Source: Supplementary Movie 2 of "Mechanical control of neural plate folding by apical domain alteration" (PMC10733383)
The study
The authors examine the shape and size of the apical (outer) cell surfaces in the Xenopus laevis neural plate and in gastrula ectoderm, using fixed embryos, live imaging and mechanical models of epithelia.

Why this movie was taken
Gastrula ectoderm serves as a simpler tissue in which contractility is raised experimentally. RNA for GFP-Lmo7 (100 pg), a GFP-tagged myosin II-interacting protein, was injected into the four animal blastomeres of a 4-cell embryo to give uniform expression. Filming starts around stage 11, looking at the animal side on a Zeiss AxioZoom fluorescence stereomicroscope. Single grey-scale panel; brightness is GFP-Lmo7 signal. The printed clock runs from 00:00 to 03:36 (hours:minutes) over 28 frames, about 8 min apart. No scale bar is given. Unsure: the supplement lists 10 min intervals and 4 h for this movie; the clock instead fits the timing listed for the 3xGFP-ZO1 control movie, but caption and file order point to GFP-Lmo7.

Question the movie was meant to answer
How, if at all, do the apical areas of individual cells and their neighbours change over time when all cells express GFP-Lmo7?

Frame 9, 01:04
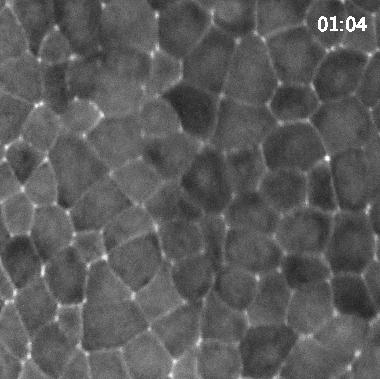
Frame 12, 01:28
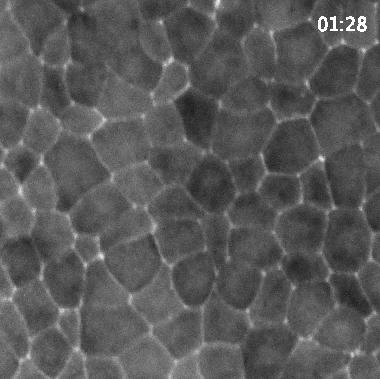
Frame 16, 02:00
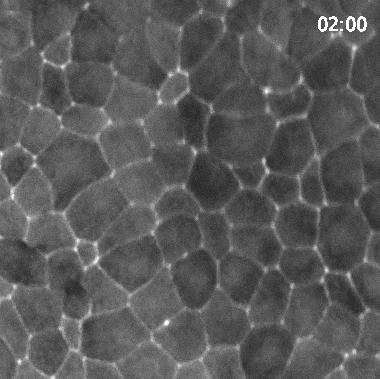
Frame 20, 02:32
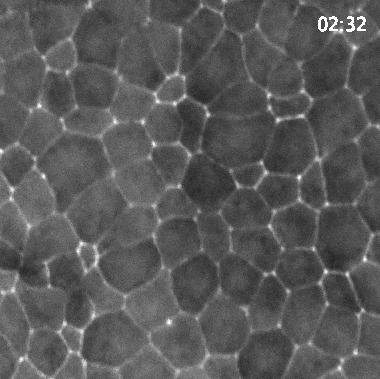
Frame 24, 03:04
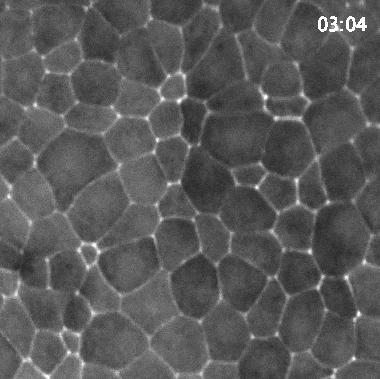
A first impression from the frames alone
Cells that constrict or flatten often border a recent division, so a neighbour's furrow may start or speed apical shrinkage. Frames: the compact, very weakly labelled and kite-shaped cells all lie beside the early trio of divisions. A corner of the kite-shaped cell is distorted toward a furrow at 00:48-01:12, and the cell shrinks later. The compact cell drops in area by 01:12 and keeps shrinking well after those furrows close. The flattening cell thins after the adjacent cleavage near 02:00, and the wedged cell is first tapered toward a furrow, then compact. Established: furrows pull on neighbours through cadherin junctions, and pulled junctions can recruit myosin in other epithelia. Inference: a brief pull could be converted into lasting contraction in cells carrying extra Lmo7, which would explain why only a minority constricts. Some of these cells were already small or shrinking, and divisions are so frequent that chance contact is a serious alternative.

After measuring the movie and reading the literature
No sign that neighbour divisions start cell shrinkage
In one frog embryo carrying extra Lmo7, 6 of 10 strongly shrinking skin cells touched a dividing cell, the same share as the cells that did not shrink (18 of 30), so the film gives no good reason to think a neighbour's division starts the shrinking, although so few cells cannot rule out a modest effect.

What could not be done comes first: division was not blocked, divisions in the ZO1 control were not tracked, and this is one embryo. The cause is untested.

The first reader saw that cells whose apical surface shrinks in GFP-Lmo7 ectoderm often lie beside a division, and proposed that the neighbour's furrow starts or speeds constriction. The parts are real. I tracked 40 interior cells that never divide and nine divisions. Three adjoining cells cleave around 00:48-00:56 and more near 02:00. The named cells shrink to 0.33-0.47 of their starting area, except one candidate (16, 0.80).

The association shows no excess. Six of 10 strong constrictors border a division, as do 18 of 30 other cells. The test is weak (odds ratio 1.0, interval 0.23-4.3) and moves with the choice of divisions: 4 of 10 against 14 of 30 for divisions up to 01:20, but 6 of 10 against 11 of 30 if the earliest division is left out. The strongest constrictor and three more border no called division. In Movie 4, one of four constrictors touched a division against 19 of 30 others.

Timing is mixed. Two wedge-like cells completed half or more of their shrinkage before their neighbour divided at 02:00; four others shrank mainly after. Non-bordering constrictors accelerated in the same period, and at 00:48 the strong constrictors changed slope by -4.2 %/frame beside a division and -3.7 elsewhere. Mild focus loss at frames 9-12 blurs this onset. Cells at furrow ends finish between 0.39 and 1.63 of starting size.

A residue goes against my reading. Over all cells, shrinkage after a neighbour's division is 1.9 %/frame faster than in non-neighbours (23 pairs, p=0.041). Among cells that end smaller it is 4.9 (14 pairs, p=0.0008), and no single event explains it. But that subset is selected on outcome, cells that do not shrink go the other way, the all-cell result fades without the 02:00 divisions (p=0.20), and part of it is non-bordering cells ceasing to shrink. Modest speeding, by pull or crowding, is not excluded.

The source paper shows this field as GFP-Lmo7 (Fig. 5; Supplementary Fig. 8), plots constricting and expanding cells, and marks mitoses in Fig. 6 without relating them to neighbours. The nearest paper opened, PMC5361196, found cadherin tension little changed during cytokinesis in Xenopus blastula. My searches found no report of the link.

Conclusion: a trigger is not supported; chance contact is the simplest reading.

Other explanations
1. A neighbour's furrow starts constriction (about 7%). For: 19, 21, 23 and 34 shrink mainly after contact. Against: 4/10 border no called division, 2/10 shrink earlier, 4/10 v 14/30 for divisions up to f11.
2. A neighbour's division modestly speeds shrinkage (about 18%, by pull or by crowding). For: -1.9 %/frame in all cells, -4.9 in net shrinkers. Against: rests partly on f16 and on outcome selection; five division times; time-shuffle p=0.07-0.26.
3. Crowding by expanding daughters is one route to 2 and cannot be separated from pull. For: 59|60 grows 2636 to 4674 px, 18|20 2171 to about 2600. Against: 56|69 grows little, 25|26 not; several neighbours of 59|60 expand.
4. Focus loss at f9-f12 (sharpness 2.65 to 2.09) may blur onset and exaggerate synchrony; it does not create the shrinkage, which persists when sharpness recovers.
5. Wrong movie (ZO1 control): rejected, Fig. 5b and Supplementary Fig. 8a show this field as GFP-Lmo7.

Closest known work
PMC5361196 (opened by search terms) is nearest: in Xenopus blastula epithelium, cadherin tension at junctions deformed by cytokinesis is similar to non-dividing cells. Same: dividing cells pulling junctions in a Xenopus epithelium. Differs: neighbour apical area and Lmo7 not measured in the passages read. It notes reported vinculin recruitment at the division site.
PMC10733383 (source, passages read): same constricting and expanding cells, no link to neighbouring divisions.
PMC10570144 (abstract opening only): constriction and mitosis in the same neuroepithelial cell, not its neighbour.
PMC12448316 (abstract opening only): Mrtfa-induced constriction in Xenopus ectoderm; no division link in the part seen.
Left as new: only an unproven small speeding of shrinkage after a neighbour's division.

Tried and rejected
Threshold-based first segmentation over-split cells; replaced with manual seeds and backward propagation. Time-shuffle of event-aligned slopes: -1.25 to -1.5 %/frame, p=0.07-0.26; comparison with all non-neighbours p=0.02-0.03, discounted as pseudoreplicated. Stratified test within shrinkers (<0.6 p=0.015-0.051; <0.8 p<0.001) was re-checked by event, leave-one-out and history swap: <0.6 -3.5, p=0.026, but p=0.07 without f11 and 0.16 without f16; <0.8 stays p<=0.013. Neighbours are more negative than non-neighbours at every event with data in both shrinker groups, which is against my reading. Spike-in: an added 2 %/frame was detected (p<0.001) on top of the existing -1.9, so the clean limit is about 1.8 %/frame. Contact test detects only near-complete enrichment (10/10 gives p=0.015). Dropping 35 and 36, whose early shared border is faint and could be a division before filming: 6/9 v 18/29. Initial rim brightness does not predict outcome (rho 0.08); centre brightness weakly (0.36, p=0.02 uncorrected). Divisions before filming, or under blurred borders at the edges, may be missed.

